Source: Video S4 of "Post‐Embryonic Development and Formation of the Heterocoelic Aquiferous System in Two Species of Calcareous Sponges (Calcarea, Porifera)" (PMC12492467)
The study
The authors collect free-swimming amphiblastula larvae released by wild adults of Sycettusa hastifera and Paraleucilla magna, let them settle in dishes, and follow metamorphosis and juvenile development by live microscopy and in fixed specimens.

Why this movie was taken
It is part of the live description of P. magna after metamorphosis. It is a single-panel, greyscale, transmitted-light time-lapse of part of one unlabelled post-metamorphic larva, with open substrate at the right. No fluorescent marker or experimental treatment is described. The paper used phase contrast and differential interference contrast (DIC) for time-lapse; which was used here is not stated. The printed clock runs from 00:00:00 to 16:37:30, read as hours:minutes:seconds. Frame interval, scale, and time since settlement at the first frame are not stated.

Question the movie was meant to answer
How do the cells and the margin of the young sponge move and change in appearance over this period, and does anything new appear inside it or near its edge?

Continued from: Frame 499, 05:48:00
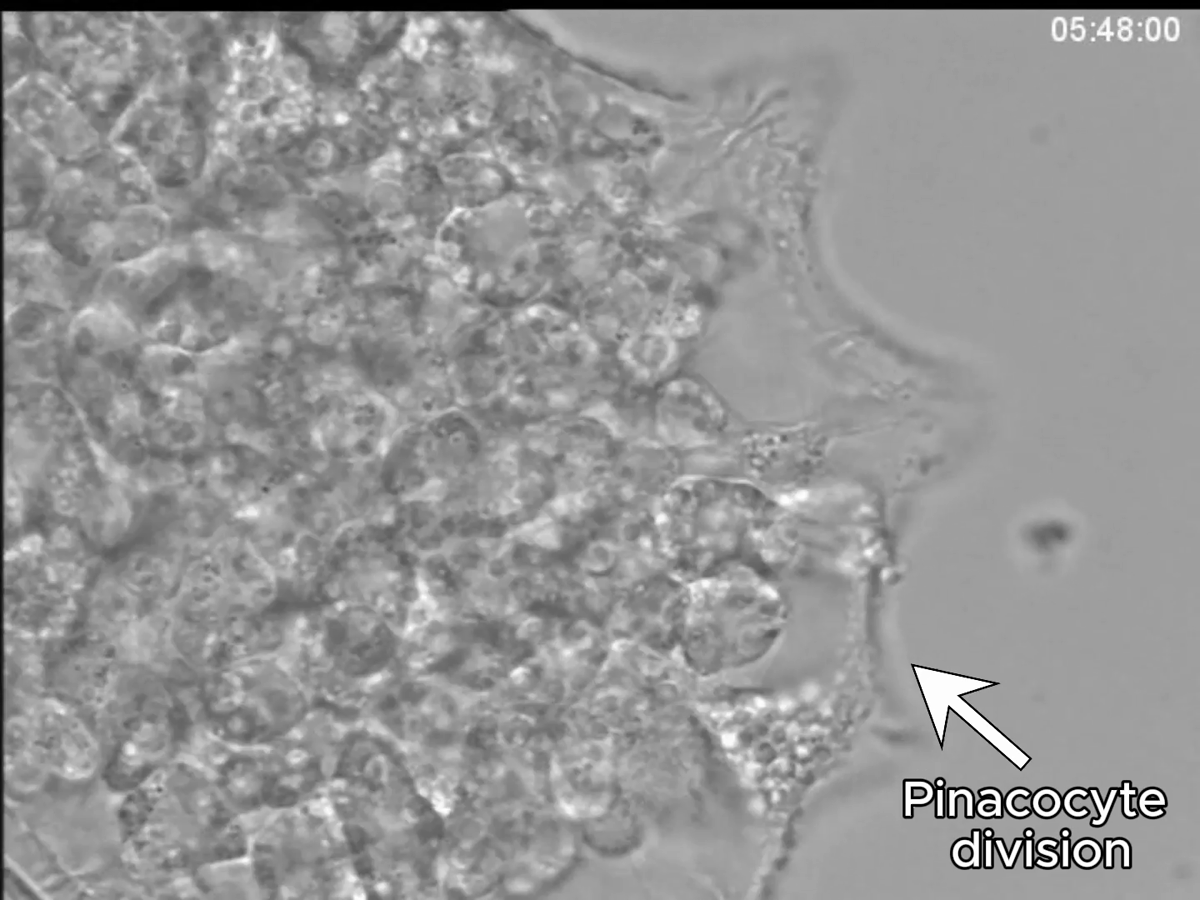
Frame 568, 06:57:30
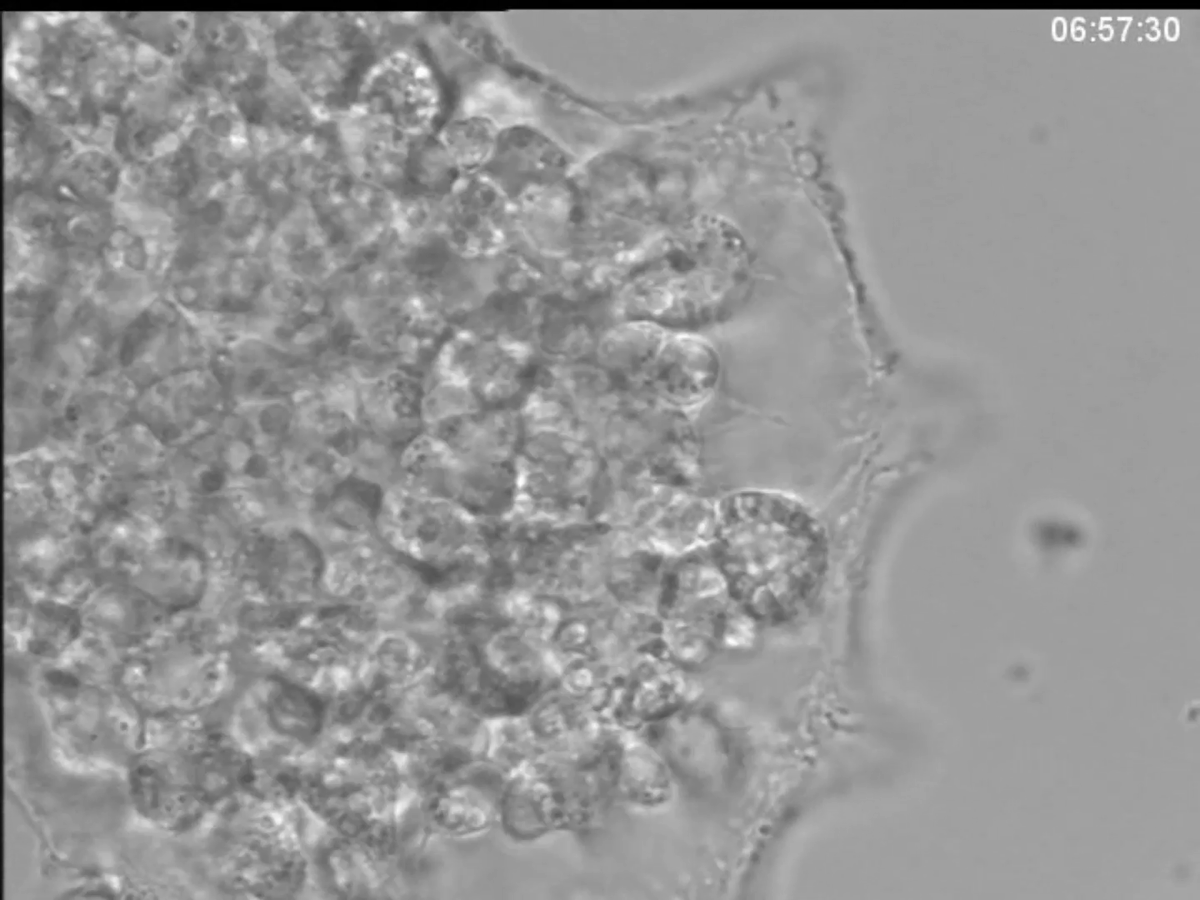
The two daughters from the marginal division do not stay as marginal cells. The lower one is stretched between rim and edge at 06:00, thins there to a few scattered vesicles by 06:09, and by about 06:16 an oval granular cell sits at the rim trailing bright vesicles toward the margin, leaving bare lamella by 06:21. It has probably drawn back into the mass, so this division does not visibly enlarge the covering. The upper daughter fades behind arriving cells and is lost.

Among the remaining granular cells, one pushes a pointed tip outward at 06:33, and by 06:57 a large, rounded one sits close to the edge. Rounding suggests loosened adhesion and a tense cortex; I see no sign of division.

A small cell stands alone over the upper lamella at 06:45 and is gone from there by 06:57, while fine threads extend from the rim, probably filopodia or retraction fibres. The main corners hold, but the upper bay becomes straighter and the lower one more concave, suggesting tension has redistributed between lasting adhesions. No definite spicule or chamber appears.

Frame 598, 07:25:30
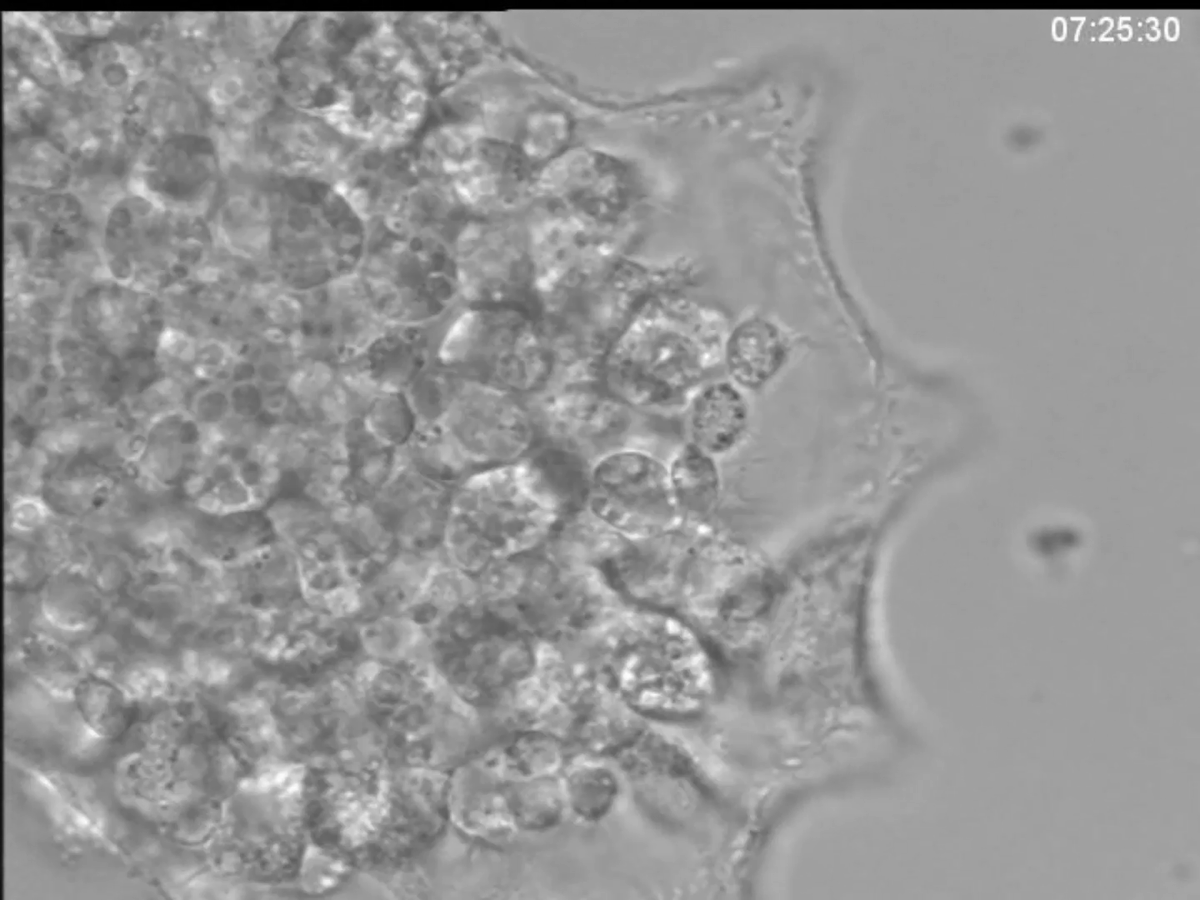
A large granular cell that had rounded near the edge now appears to flatten into the thin covering, so its rounding was not the start of a retreat into the body. It puts out pointed corners toward the margin at 07:01 and spreads broadly there by 07:12, though its boundary with neighbours is unclear. By 07:21 to 07:25 its inclusions lie dispersed in a thin sheet reaching the edge below the central corner. This favours reserve-laden cells supplying pinacoderm, but similar spreading has reversed before. The margin beside it becomes smoother and more deeply concave between its holds, consistent with a contractile edge.

A neighbouring granular cell instead stays compact at the rim from about 07:12, so similar cells behave differently side by side. Higher up, a finger of cells extends over the lamella by 07:18 and shortens by 07:25, leaving small, rounded, vesicle-bearing cells at the rim, probably through renewed contraction. Deeper cells look sharper, partly through focus; I see no definite spicule or chamber.

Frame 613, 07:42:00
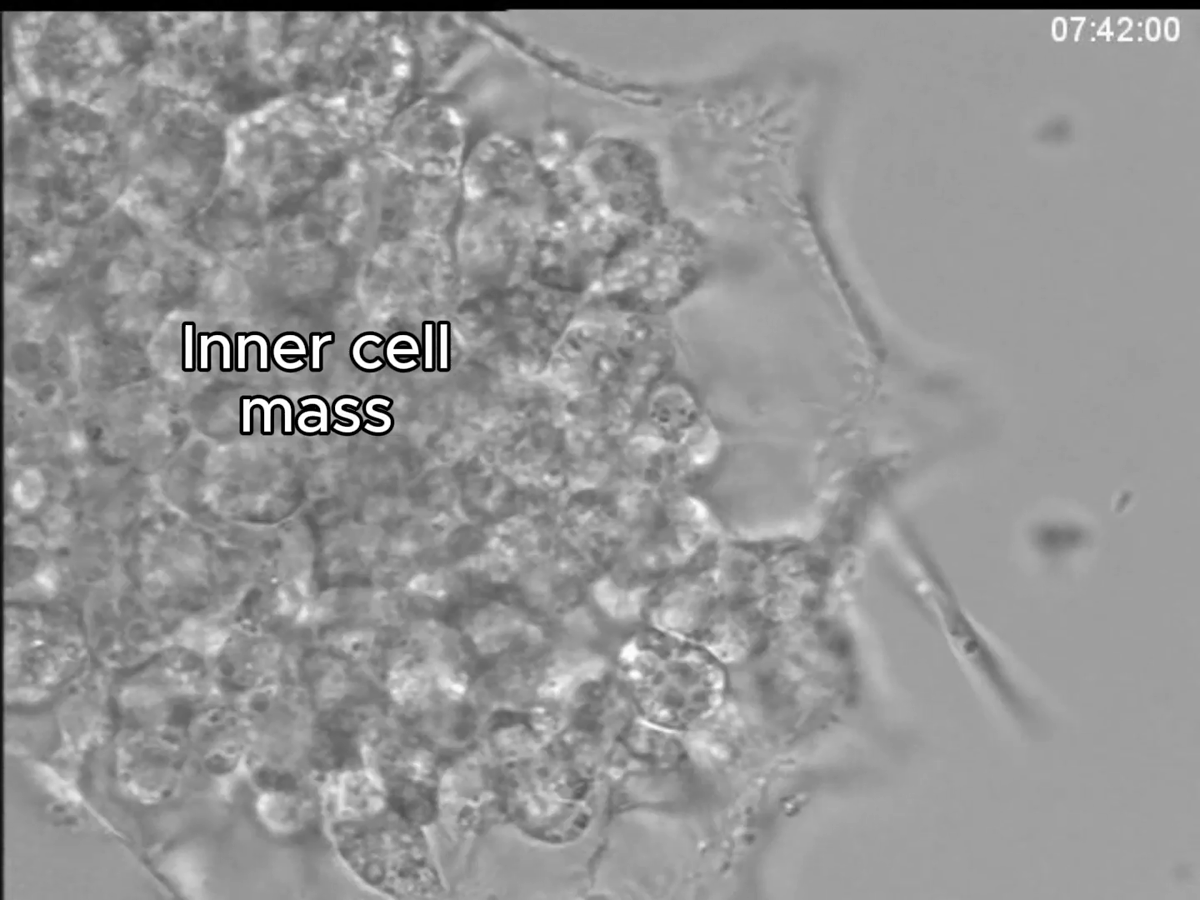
The inner cell mass, as the authors now label it, keeps changing shape behind the lamella. By 07:30 one small cell at the rim is pointed and trails a fine thread over the lamella; by 07:33 it no longer projects. Such probing and recoil fit weak attachment plus cortical contraction. The compact granular cell holds its place as neighbours reshuffle. At 07:31 its inclusions ring a clearer centre, possibly the nucleus, and it looks rounder afterward, though it has not visibly divided.

The granular cell flattened below the central corner stays spread through 07:39, but by 07:42 its inclusions look bunched and bulging behind a blurred edge. It has probably begun to contract, although focus contributes, so its place in the pinacoderm is still not secure.

A needle with a small central body lies against the margin at 07:42, absent 2.5 minutes earlier. That arrival is too abrupt for spicule growth there; a drifting or gliding pennate diatom is more likely. No definite chamber appears.

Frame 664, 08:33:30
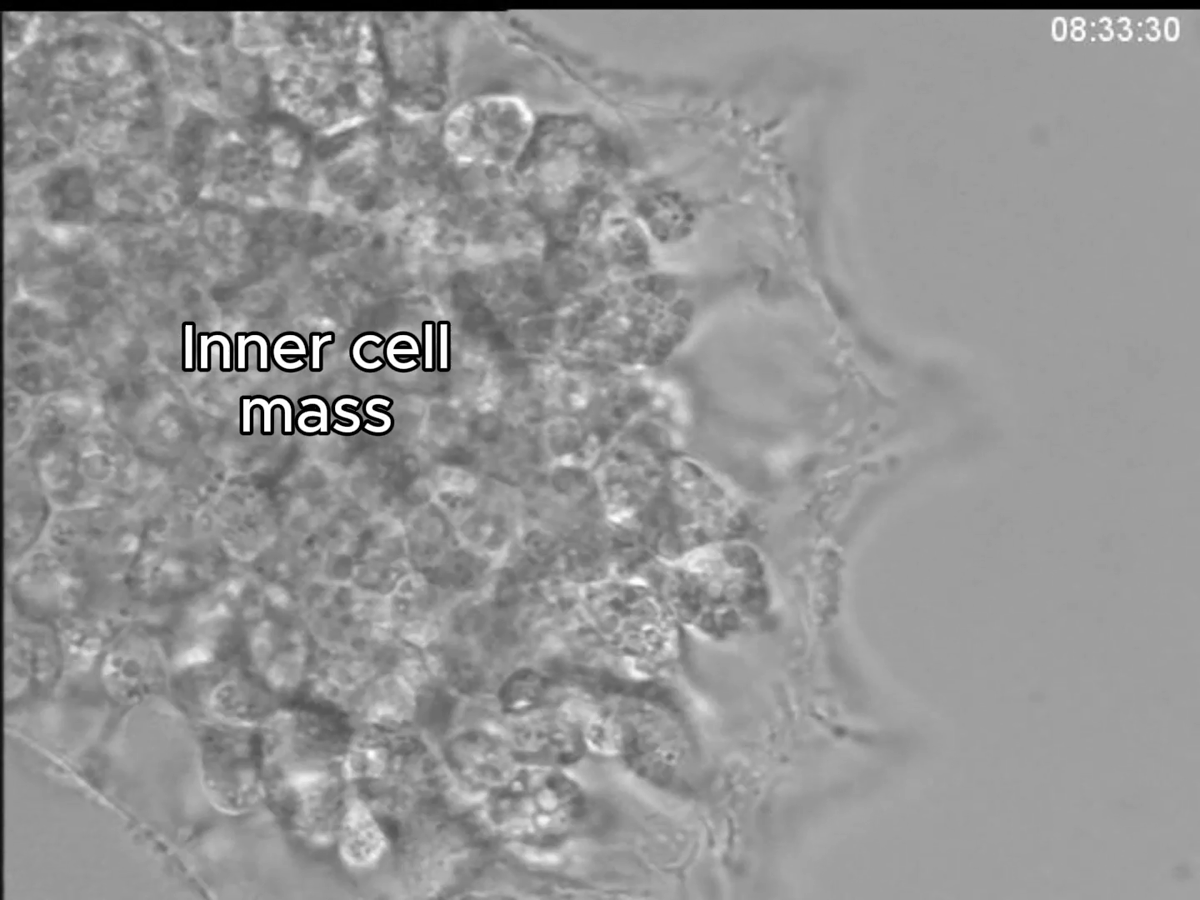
The inner mass keeps sending cells onto the lamella and taking most of them back, probably including the granular cell that had looked closest to joining the covering. That cell, flattened below the central corner, stands apart from the rim by 07:49. By 07:57 it is a thin sheet with inclusions around a clearer centre, probably its nucleus, blurred while the margin beside it is sharp, so it lies at another depth. From about 08:02 its visible inclusions shrink toward the rim; a vesicle-bearing body sits there at 08:04–08:06, and by about 08:12–08:18 it is a compact granular cell against its neighbour. Retraction explains this better than stable flattening, although a cell sliding past above or below cannot be excluded. Lamella and the pointed lower corner persist where it had been, and a beaded strip of inclusions stays along the lower bay's edge, probably in a resident pinacocyte.

Elsewhere the excursions also reverse. A bright, vesicle-filled cell lies near the central corner at 08:15, stretches toward it at 08:24 and no longer reaches it at 08:33, consistent with brief adhesion followed by contraction. Small rounded cells visit the upper lamella similarly. The compact granular cell, if I follow it correctly, deforms without visibly dividing.

The needle is gone by 07:49, further evidence against a growing spicule. No chamber appears.

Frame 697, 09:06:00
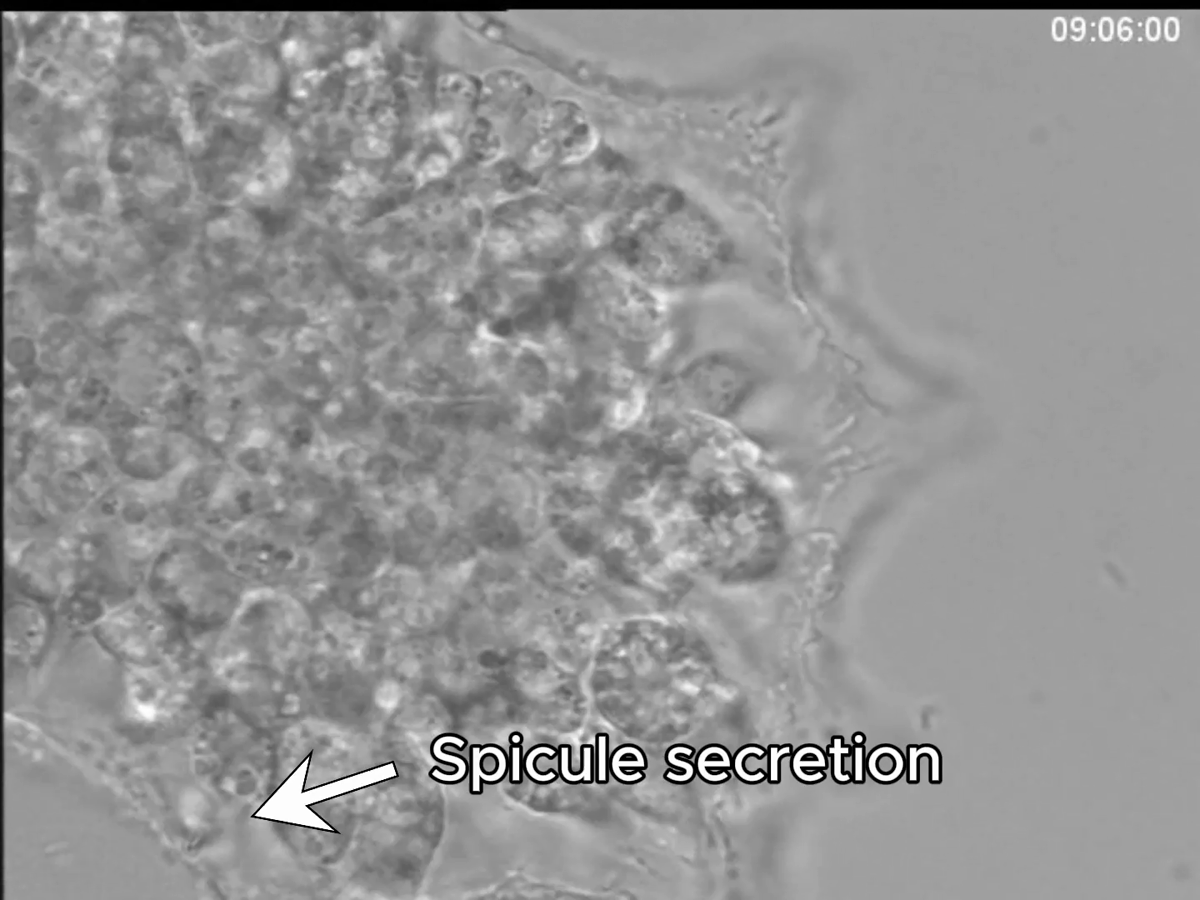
The authors mark spicule secretion at 09:06, at the body's lower edge, where inner cells meet the thin margin, and a first sliver of mineral is probably visible there. A short, straight, sharply refractile tip can be made out from about 08:55 at the margin-facing end of a round, bright body, and it holds that place at 09:06. In calcareous sponges, sclerocytes secrete calcite into an extracellular space sealed by junctions between them, two cells making each ray (PMC5390275), so the bright body is probably part of such a group, though its cells cannot be separated here. A faint straight line deeper in the mass, seen only at the end, is not yet evidence of another spicule.

Elsewhere the reversible excursions continue. A granular cell reaches over the upper lamella with a pointed tip from 08:37 to 08:43, then rounds up at the rim by 08:54, consistent with brief adhesion followed by contraction. Others press toward the central corner, and a large granular cell ends rounded beside the lower bay. The central corner holds throughout, so skeleton formation begins while the cells are still rearranging and before any chamber is visible here.

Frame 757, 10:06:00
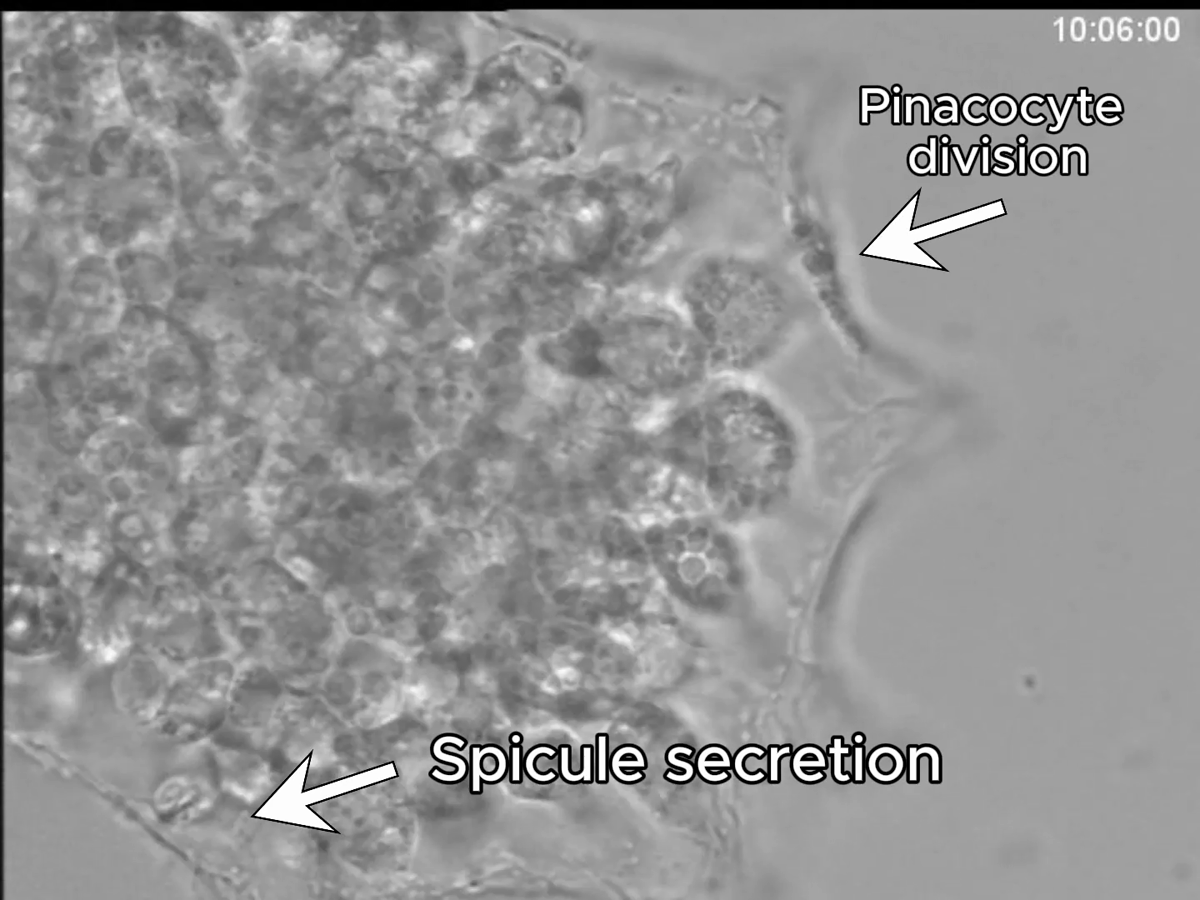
A spicule is now growing at the site the authors marked, while a cell in the thin covering gathers itself where they mark a pinacocyte division. At the spicule site, the refractile tip stays at the margin-facing end of the round cell and becomes a short, straight rod; its visible length roughly doubles between 09:06 and 10:06, when it reaches across more than half of the cell. Growth in one direction at a fixed place fits mineral being added by a sclerocyte better than a passing vesicle. The faint deep line does not persist, which weakens it as a second spicule.

The edge of the upper bay thickens from about 09:25, shows a slender spindle by 09:45, and by 10:06 holds a thicker, beaded strip of inclusions. A pinacocyte thickening before mitosis, while stretched between two adhesions, would explain this. Thickening alone is not specific, since the lower bay's edge also becomes a smooth, heavy arc, probably through contraction. I see no chromosomes or furrow yet.

Inner cells keep probing: from 09:55 a vesicle-filled cell nearly reaches the upper margin, and at 10:06 it is rounded but still close behind the thickening pinacocyte.

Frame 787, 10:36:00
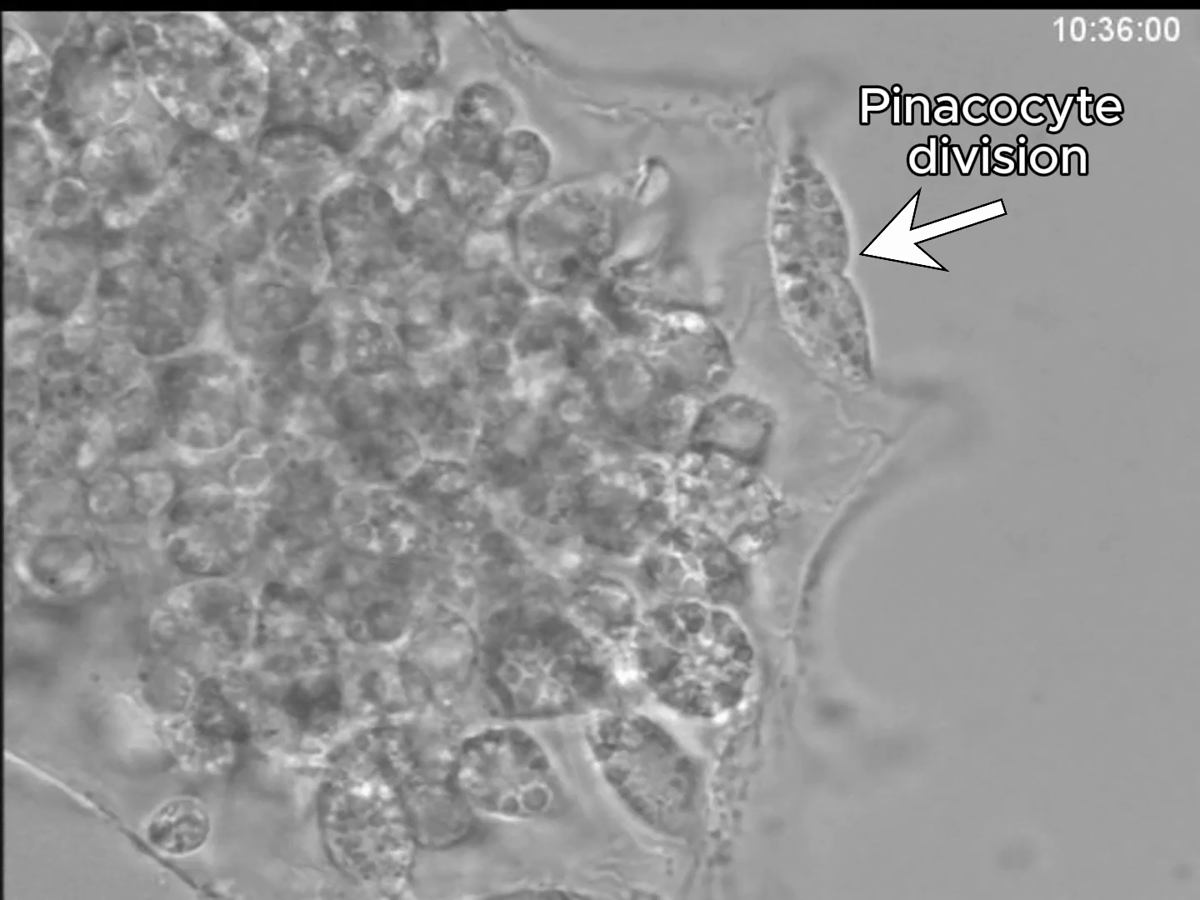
The marginal pinacocyte swells into a broad, granular spindle and begins to look two-lobed, giving this division label its first direct support. It thickens most between 10:15 and 10:21, and by 10:36 a notch indents its outer edge midway, beside a faint line across the cell. This could be an early cleavage furrow, in a cell held stretched by its end attachments instead of rounding fully. However, at 10:15 a vesicle-filled inner cell reaches the pinacocyte, and by 10:21 only a dark tapered remnant lies between it and the rim. The inner cell may have retracted or flattened alongside, so the two lobes could instead be two cells; the single smooth outline between 10:26 and 10:34 favours one. No chromosomes are visible.

Two spicules now appear to be forming. At the marked lower site, the rod lies diagonally across a small, isolated round cell, its outer end directed at the margin. A second thin, straight rod stands at the rim behind the upper bay from about 10:08, is plain at 10:18–10:28, and by 10:36 lies within a small bright cell, probably also a sclerocyte. Both sites face the space next to the covering. Granular cells near the lower margin look rounder and more separate, partly through sharper focus, without a definite chamber.

